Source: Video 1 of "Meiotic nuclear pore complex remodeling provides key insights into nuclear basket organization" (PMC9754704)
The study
The authors film living budding yeast (Saccharomyces cerevisiae, SK1 background) going through meiosis and gamete formation, and ask how the parts of the nuclear pore complex behave and what controls them. The nuclear basket is the part of the pore complex that connects the nuclear periphery with chromatin.

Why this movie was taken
It is part of a basic description in which different GFP-tagged pore proteins are each followed alongside a histone. This strain (UB14646) has no mutation in the tagged pore protein. It carries Nup60-GFP, a nuclear basket protein, and Htb1-mCherry, a histone that marks the chromatin. Left panel: merge, with Nup60-GFP apparently green and Htb1-mCherry magenta. Right panel: one channel in grey, apparently Nup60-GFP alone (panels are not labelled). Widefield maximum intensity projections over 8 µm, one image every 5 min, 46 frames (about 225 min); no clock is printed. Cells were in sporulation medium at 30°C. Scale bar 2 µm.

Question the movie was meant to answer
Where is Nup60 relative to the chromatin during meiosis, and does its distribution change over time?

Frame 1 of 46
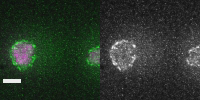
Yeast keep the nuclear envelope intact through both meiotic divisions, so the nuclear pore complexes must keep working in a membrane that is being reshaped around dividing chromosomes, before four gamete nuclei are packaged into spores. Each pore is a ring-shaped channel embedded in the envelope. On its nucleoplasmic side sits the basket, where Nup60, known from other work to bind both the inner membrane and the pore core, helps anchor other basket proteins such as Mlp1 and Nup2 and links pores to nearby chromatin. Nup60-GFP therefore reports where the basket is, and Htb1-mCherry reports which meiotic stage the chromatin has reached. The test is whether the basket stays with the pores and the chromatin throughout, or parts from them at some stage.

At the start, the cell has a single round nucleus about 3 µm across with one undivided chromatin mass, so anaphase I has not begun; histone alone cannot say whether the cell is in prophase I or already at metaphase I. Nup60 outlines that mass as a beaded rim with brighter patches and gaps, as expected for baskets on unevenly spaced or clustered pores. The spots over the chromatin are probably pores on the upper and lower envelope, flattened together by the projection. A neighbouring nucleus, partly in view, looks similar.

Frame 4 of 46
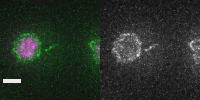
The cell has not begun anaphase I: it keeps one undivided chromatin mass with Nup60 around the whole nucleus, so the basket has not left the envelope in these 15 minutes. The envelope itself is active. Its Nup60 patches and gaps fall in different places in each frame, the nucleus shifts, and the neighbouring nucleus becomes more angular. In other work, telomeres in prophase I are coupled through the envelope to cytoplasmic actin, which pulls chromosomes about and distorts the nucleus (PMC8656277). That may contribute if this cell is still in prophase, which histone alone cannot show, and 5-minute sampling cannot follow the movements.

A short Nup60-positive tail protrudes from the rim in frame 3, and in frame 4 a thin strand about 1.5 µm long lies just outside the nucleus, without detectable histone. It is probably a drawn-out finger of pore-bearing envelope with a connection too faint to see, although a detached membrane fragment is possible. A single frame does not make it a lasting redistribution of Nup60.

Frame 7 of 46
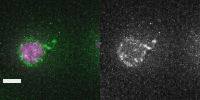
The cell has still not started to separate its chromatin, and its nuclear envelope keeps throwing out and taking back short extensions while the baskets stay on it. The strand seen at frame 4 is gone five minutes later, when Nup60-bearing folds bulge from a different side of the nucleus. By frame 6 the nucleus is a smooth oval, and in frame 7 a bent finger about 1.5 µm long extends from the rim, ending in a bright patch. This finger joins the rim at its base, which favours the earlier reading of the strand as drawn-out envelope rather than a detached fragment.

Nup60 in the fingers probably means that pores with baskets are carried along in the membrane. The fingers contain no detectable histone, but that does not exclude actin pulling: in other work, actin draws long tubes of envelope out of the prophase nucleus with or without a chromosome inside (PMC8656277). If the cell has already left prophase, cytoplasmic microtubules at the spindle pole bodies are another candidate, and neither actin nor microtubules are labelled. Basket and chromatin have not parted overall.

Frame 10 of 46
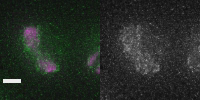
The cell carries out anaphase I, and Nup60 loses its tight rim pattern at the same time. At frame 8 the finger has dwindled to a thin tail on the same side of a teardrop-shaped nucleus, so it lasted at least five minutes. The nucleus then becomes angular, with Nup60-positive lobes beyond the chromatin. Over the last five minutes the histone mass separates into two lobes almost 4 µm apart, joined by a faint bridge, presumably as the spindle elongates inside an unbroken envelope. Division coming only 15 minutes after the finger suggests that the cell had probably left prophase by then, so spindle pole microtubules may have drawn it out.

The Nup60 beads begin to fade at frame 9, when the rim drops from brighter to dimmer than the nuclear interior, and by frame 10 a dim haze covers both lobes and the bridge, with only traces of rim. This suggests that some Nup60 has come off the pores but stayed in the nucleus. Kinases active at this stage, such as Polo kinase Cdc5, could loosen it. Blur is an unlikely cause because the chromatin edges stay as sharp as before. Pores spread over more membrane could look similar; a returning rim would favour reversible release.

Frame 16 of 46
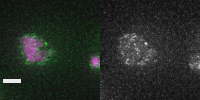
The cell finishes anaphase I, and Nup60 begins to return to the nuclear rim almost at once. By frame 11, five minutes after the haze, beads again line both lobes and the neck between them, and they persist to frame 16, although the rim stays dimmer than before division. This supports brief, reversible release of some Nup60 from pores, with phosphatases probably reversing kinase action as the cell exits meiosis I; in other work Cdc14 phosphatase is released at this point (PMC10550323). It also argues against simple dilution over stretched membrane, because the rim returns while the lobes are still about 4 µm apart.

The lobes then draw together over about 20 minutes and form one compact nucleus. Yeast normally do not divide the nucleus at meiosis I, so the shared envelope probably recoils once the spindle disassembles, although lobes overlapping in projection would exaggerate the merger. At frame 16, Nup60 also surrounds a histone-poor notch, perhaps the nucleolus or a gap between the two chromatin masses. The cell is probably between divisions or entering meiosis II.

The neighbour seems to be a division ahead. Its chromatin lobes came into view without a clear Nup60 rim at frames 7 to 9, and from frame 12 they are compact, brighter in histone than this cell's lobes, and edged by Nup60, so it has probably just completed meiosis II.

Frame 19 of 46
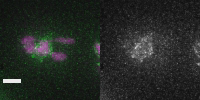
The cell enters anaphase II, and for the first time the basket protein and much of the chromatin part company. At frame 17 the nucleus is still compact and rimmed by Nup60, with only faint histone protrusions. Within five minutes chromatin lobes push out on both sides, presumably drawn by two spindles inside the shared envelope, and by frame 19 they lie farther apart. They carry no clear Nup60 rim, while beads stay clustered around the chromatin still in the middle.

At anaphase I Nup60 spanned both lobes, so stretching alone poorly explains this exclusion. Pores, with baskets attached, are probably held back in the central envelope, perhaps by a barrier where the forming prospore membranes enclose each lobe. Neither core pores nor those membranes are labelled here. A faint haze over the left lobes may be Nup60 released from pores, but it is barely above background.

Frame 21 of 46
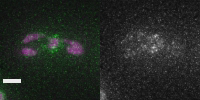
Four chromatin lobes move out in anaphase II while a fifth, histone-positive remnant stays between them, and Nup60 begins to appear on both sides of this split. By frame 20 all four lobes stand apart from the centre, and at frame 21 the two on the right overlap, probably in projection. The remnant shrinks from about 1.5 to 1.2 µm, and tails on the lobes point toward it, so chromatin is probably still being drawn outward through narrow necks.

The brightest Nup60 beads stay around the remnant, which supports retention of pore-bearing envelope there. By frame 21, however, faint speckle covers the lobes on both sides. The signal rises slightly over the right pair, whereas over the left lobes it becomes grainier without getting brighter. My frame 19 reading of baskets simply held back with their pores now looks incomplete: some Nup60 may be coming off retained pores and collecting on the future gamete chromatin or envelope. Pores entering the lobes could look the same, and the signal is close to background, so a rim forming there would be stronger evidence of Nup60 joining the gamete nuclei.

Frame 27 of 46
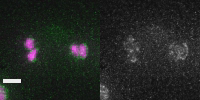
The cell finishes meiosis II with Nup60 back on the chromatin that will be inherited. The central remnant still has histone and bright Nup60 beads at frame 22, its histone is faint at frame 23, and none is detectable at frame 24. Central Nup60 falls by about half over those ten minutes while it rises over the gamete chromatin, first on the right pair and then on the left. By frame 24 the four chromatin masses have lost their tails and become compact and brighter, and Nup60 beads edge both pairs. They persist to frame 27, when a partial rim is clear around the right pair, while the centre keeps only a fading, histone-free haze.

This strengthens the frame 21 view that baskets are not simply abandoned with their pores. Other work shows that core pore proteins are largely left in a discarded envelope compartment while basket proteins return to the gamete nuclei within about 30 minutes (PMC6711709); Nup60 probably detaches from the discarded pores and rebinds pores or inner membrane in the gamete nuclei. New synthesis or whole pores entering remain possible without a core marker. A second neighbour, newly in view, keeps a bright rim meanwhile, which argues against bleaching as the cause of the central loss. The last histone was probably drawn into the gamete nuclei, though degradation is not excluded.

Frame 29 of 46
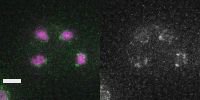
The four gamete nuclei move apart and carry Nup60 with them, so the basket protein now belongs to each nucleus separately. Within five minutes of frame 27, the members of each pair go from touching or overlapping to 2.4 to 3 µm apart, and they lie about 3 µm apart at frame 29. The right pair overlapped in projection, so part of its jump may be the pair turning into view rather than separating. Such a fast step probably follows disassembly of the meiosis II spindles and closure of the prospore membranes, which would free each nucleus to move and round up, but neither is labelled.

At frame 28, one nucleus trails a chromatin tail with Nup60 at its tip, and the tail is gone five minutes later. Nup60 travelling on this deformed nucleus fits attachment to its envelope, presumably at pores, rather than a loose cloud around it. Each rim is patchy, with several bright spots facing the cell interior and just outside the chromatin. These may be clustered pores or small envelope bulges. A faint, histone-free haze remains between the two upper nuclei, so any Nup60 left behind is minor.

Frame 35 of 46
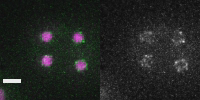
The four gamete nuclei relax into compact spheres, and Nup60 spreads around each one, so the basket protein is now organised as it was before the divisions, on a smaller scale. The chromatin masses are still oval at frames 29 and 30, and the last elongated one rounds up by frame 33, each ending about 1.2 µm across. This probably reflects loss of spindle pull on envelopes that are now closed. The nuclei also settle more slowly than they separated, into a roughly square arrangement, perhaps as the young spores grow and pack together.

By frames 33 to 35, the lower nuclei show beaded Nup60 rings with dimmer centres, clearest in the lower right one. That favours Nup60 on the gamete envelope, presumably at pores, over a loose nucleoplasmic pool. It does not show whether the pores are inherited or new. The bright spots I described at frame 29 as facing the cell interior do not keep that orientation: single patches appear on different sides and fade, so they are probably passing pore clusters or envelope bulges rather than a lasting polarity.

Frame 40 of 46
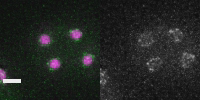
The young gamete nuclei keep Nup60 at their edges. Over these 25 minutes the beaded rims persist on all four, weakest on the upper left, and no bright Nup60 pool forms between them. Basket attachment therefore looks stably restored, and Nup60's departure from the chromatin was confined to meiosis II. Individual patches still shift, as expected for mobile or unevenly spaced pores on small turning nuclei.

The envelopes remain deformable. At frame 38 the upper right nucleus has a Nup60 arc bulging past its chromatin, gone five minutes later. The histone-poor space inside might be nucleolus or a passing fold.

The four nuclei turn slowly in the same sense, by about 15 degrees or up to 1 µm, while roughly keeping their spacing. Packed spores rotating together within the mother cell would do this, although the whole cell may be turning.

The second neighbour probably goes through the same change. Its bright rim had gone from view by frame 32; chromatin reappears at frame 35 without a clear Nup60 rim, trails a histone streak at frame 39, and by frame 40 is compact, brighter in histone and edged by Nup60 beads. This sequence resembles anaphase II and gamete nucleus formation, but too little is in view to stage it surely.

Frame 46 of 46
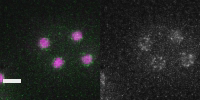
The four gamete nuclei hold steady, and Nup60 stays at their edges for this last half hour. Their chromatin remains compact, and beads surround each mass, with no bright Nup60 pool forming between them. The upper left nucleus, whose rim was weakest, shows clear beads by frames 44 and 45, so it had probably not retained less Nup60. Beads briefly extend past the chromatin on the lower left nucleus at frame 44 and the upper right at frame 45. These are probably passing envelope bulges, and neither lasts five minutes. The turning has nearly stopped, as if the spores were settling. The neighbour's visible chromatin stays small, bright and edged by Nup60 beads, as expected of a gamete nucleus, which supports reading its earlier rimless phase as meiosis II.

Across the movie, Nup60 follows the envelope, loses its tight rim briefly at anaphase I, then largely separates from the outgoing chromatin at anaphase II before returning to the gamete nuclei. Regulated detachment and reattachment of the basket best explains this, but without a core pore marker, release from pores remains inferred.

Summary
Yeast divide their chromosomes twice inside an unbroken nuclear envelope, so nuclear pores and their baskets must be distributed while the membrane is reshaped. Nup60 starts as a beaded rim around one undivided nucleus, which puts out short Nup60-bearing envelope fingers (10–35 min). At anaphase I (45 min) the rim gives way to a haze over both chromatin lobes, then begins to return by 50 min. The lobes then draw back into one compact nucleus by about 75 min.

In anaphase II (85–105 min) four chromatin lobes move outward, while the brightest Nup60 stays around a central, histone-positive remnant. By 115 min the remnant has no detectable histone and Nup60 beads edge the gamete chromatin. The four nuclei separate by 135 min and round up, keeping beaded rims to the end (225 min). Other work shows core pore proteins being largely discarded at meiosis II while basket proteins return (PMC6711709). Nup60 probably detaches from the discarded pores and rebinds gamete nuclei, but neither step is directly visible here.

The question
Nup60 lies at the edge of the chromatin for most of meiosis, and its distribution changes twice. Its rim becomes diffuse over both lobes at anaphase I (frames 9–10) and is returning five minutes later, though dimmer than before. In anaphase II it largely parts from the outgoing chromatin and concentrates centrally (frames 18–22), then returns to all four gamete nuclei (frames 24–29) and stays there (to frame 46).

The movie answers the location question clearly for meiosis II. The anaphase I change is brief, but blur is an unlikely cause because the chromatin edges stay sharp. It does not show mechanism: without a core pore marker, detachment, new synthesis and entry of whole pores remain possible. It follows only one complete cell, although two partly visible neighbours, at other times, also show rimless chromatin that becomes compact and regains Nup60, probably at meiosis II.

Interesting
1. *The rim blurs at anaphase I.* Some Nup60 may leave pores briefly, perhaps through Polo kinase Cdc5. I am moderately sure. In companion movies of single cells, the basket protein Nup2 shows the same brief haze, whereas the transmembrane pore protein Pom34 and a Nup60 phosphomutant keep their beads. That fits phosphorylation-controlled release of the basket rather than dilution of pores. Faster imaging with a core pore marker, with and without Cdc5 depletion, would test this.

2. *A fifth chromatin mass lingers centrally for 15 to 20 minutes in anaphase II.* Its presence is clear, and a similar mass appears in the companion Pom34 cell; its nature is not known. It could be late-segregating chromatin, such as rDNA, or histone left behind. Other work finds that young cells deliver all their rDNA and chromatin to the gametes, while lasting histone remnants are mainly seen in old cells (PMC6711709), so the disappearance here favours late segregation. Labelled rDNA and other loci, with a nucleolar marker, would distinguish these.

3. *Nup60 appears faintly over outer lobes while the centre is still bright (frames 21–22), rising first on the right pair.* Nup60 may reach gamete chromatin or inner membrane before a full rim forms. I am unsure because the signal is near background, and the companion Pom34 cell has a similar weak haze over its outer lobes. Photoconverting central Nup60 would show whether the same molecules return, and core pore and membrane markers would show what they bind.

